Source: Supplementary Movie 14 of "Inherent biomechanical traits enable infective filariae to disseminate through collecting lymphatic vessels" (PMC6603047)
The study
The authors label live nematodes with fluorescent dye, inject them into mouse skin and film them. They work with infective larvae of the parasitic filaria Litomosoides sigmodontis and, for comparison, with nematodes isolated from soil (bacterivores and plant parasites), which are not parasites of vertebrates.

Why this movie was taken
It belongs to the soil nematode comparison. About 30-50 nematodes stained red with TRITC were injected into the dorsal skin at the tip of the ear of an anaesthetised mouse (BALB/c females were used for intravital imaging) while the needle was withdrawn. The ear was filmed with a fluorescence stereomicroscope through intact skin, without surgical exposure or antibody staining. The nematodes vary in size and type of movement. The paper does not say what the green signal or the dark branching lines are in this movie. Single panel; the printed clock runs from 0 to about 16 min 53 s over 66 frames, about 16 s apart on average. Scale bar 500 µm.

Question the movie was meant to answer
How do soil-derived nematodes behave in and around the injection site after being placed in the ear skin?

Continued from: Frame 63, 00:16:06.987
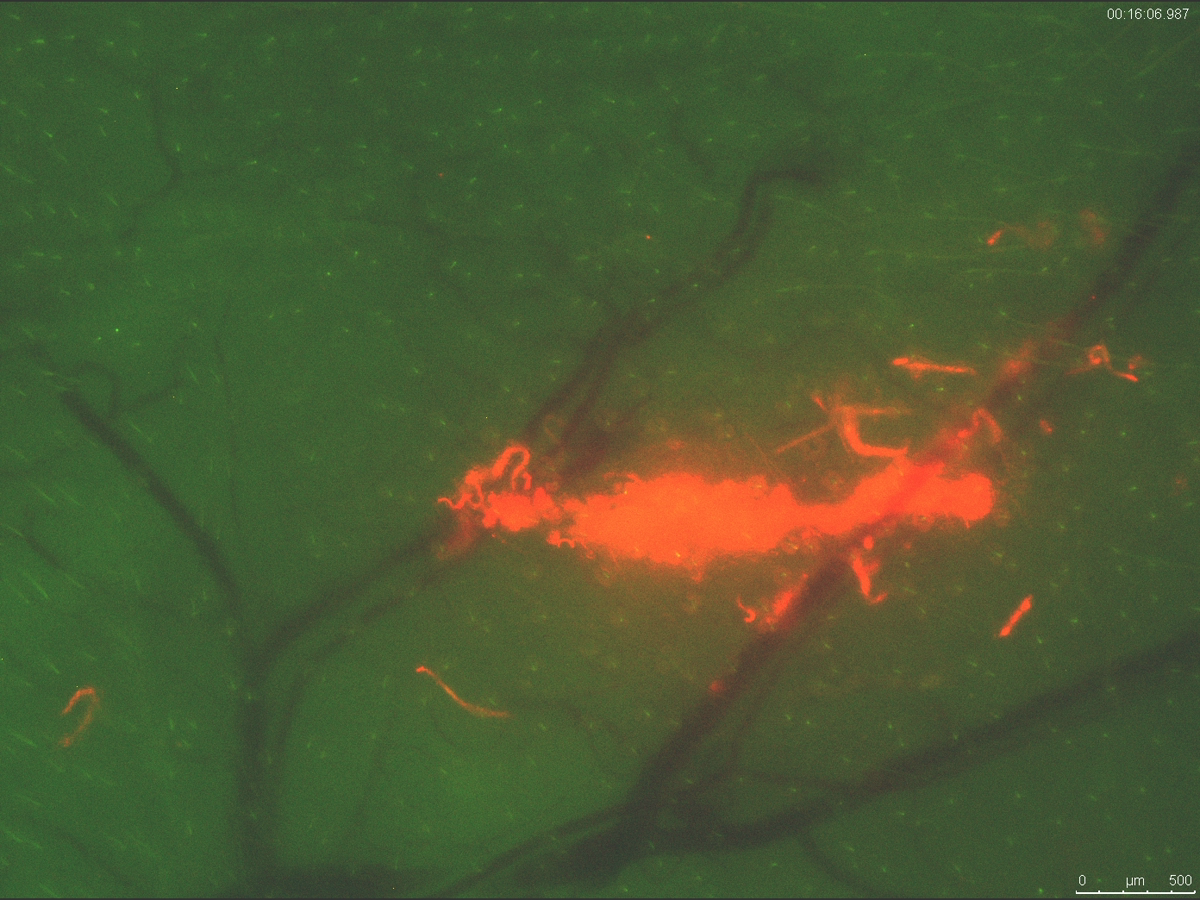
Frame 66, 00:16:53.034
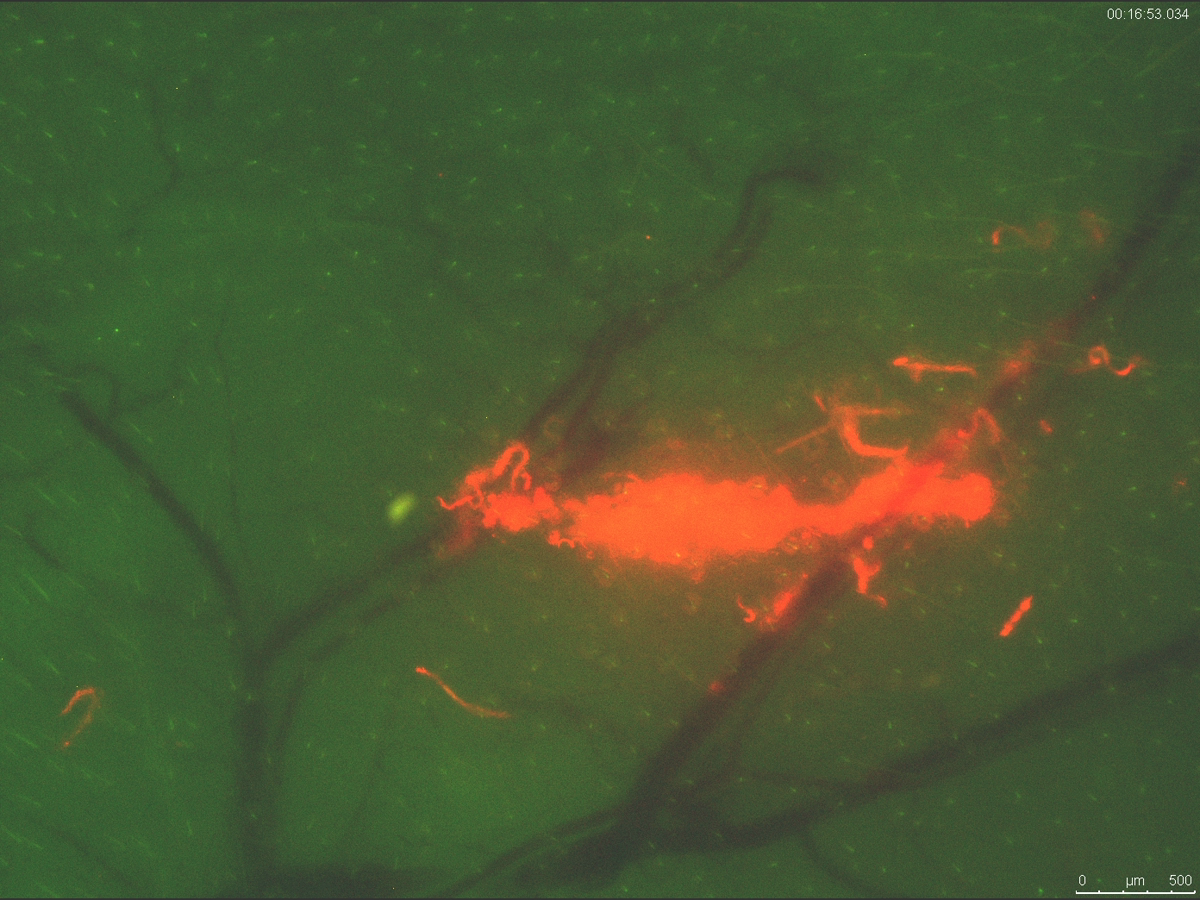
The soil nematodes end the movie as they spent most of it, with a few bending locally and none leaving. The small worm past the crossing vessel makes its strongest movement of the movie: its free end first bends down into a short hook, then swings into an upturned one, while its ring stays anchored. The free worm near the deposit throws a wave along its body and is straight again by the last frame. The wavy worm along the vessel turns its bright tip back into a hook, and the rod-like worm draws in its thin end once more. The isolated worm and the farthest worm hold their positions, and the deposit keeps its outline.

Muscle therefore still works in many of the visible worms after almost 17 minutes, but the only clear crawl was the early one. Packed worms are hidden, and slower spread could follow later.

An unlabelled body about 120 µm long, bright outside the TRITC channel, appears beside the deposit in the last frame only; it is too large for a single leukocyte and may be surface debris, so it is not evidence of an immune response.

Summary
Nematodes crawl by sending bends along the body with longitudinal muscle, pushing a pressurised, cuticle-covered body against its surroundings. Here the TRITC-stained soil nematodes kept bending but made little headway in mouse ear skin. At 0:00 most stain lay in a packed deposit over 2 mm long, and several worms were already apart from it. The isolated worm made the only clear crawl, about 150 µm at its leading tip in the first minute, and had slowed by 4:36. It then withdrew and retried three times, pulling its tip back about 70–90 µm at about 6:24, 10:00 and 12:45, probed sideways before 9:12, changed heading by 13:48 and afterwards stayed almost still. At 16:53 its tip lay about 150 µm from its start, but its visible tail was back within about 60 µm of where it began, so much of the crawl was undone. Other worms coiled, hooked, shortened or straightened in separate bouts, including a rod-like worm that at first looked inert. The farthest worm re-bent along its whole length at about 14–15:30 without travelling. The deposit kept its outline throughout.

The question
The movie answers this partly. Some soil nematodes stay active for almost 17 minutes, but they mostly bend locally and do not visibly leave the injection site. Comparing 0:00, 4:36 and 16:53 shows the stable deposit and the one limited crawl; 6:24, 9:12 and 13:48 show withdrawal and re-aiming with little net travel; 13:48 and 16:07 show the farthest worm's re-bending. Worms packed inside the deposit cannot be resolved, worms already outside at 0:00 may have been carried there by injected fluid, and depth is unknown. Frames 15 s apart also miss fast waves. The movie cannot show later spread or why progress fails, and it contains no filarial larvae for comparison. It does not show that soil nematodes are incapable: in a later study, a fraction of them migrated through mouse dermis and entered lymphatics (PMC6978462).

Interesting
1. The isolated worm's visible length, followed along its bends, rises from about 400 to 470 µm and falls again briefly during a withdrawal. A nematode is unlikely to stretch that much, so part of it probably began tilted, bent or deeper (moderate confidence). Multiphoton stacks with collagen second-harmonic imaging would show its path and whether it is in dermis at all.

2. The isolated worm repeatedly withdraws its front and finally takes a new heading, and the farthest worm bends front then rear without moving off. This could mean poor traction, head searching or a response to heat, since heated C. elegans reverse and turn (PMC3520762) (bending: high confidence; cause: low). Body curvature could be filmed several times a second in collagen gels of different density at soil and skin temperatures.

3. Stain follows the crossing vessel from 0:00 and barely extends later. Injected fluid may have opened a path beside the vessel, passively carrying dye or worms (low to moderate confidence). Co-injecting inert beads and dead stained worms, with vessels and lymphatics labelled, would separate passive placement from crawling.

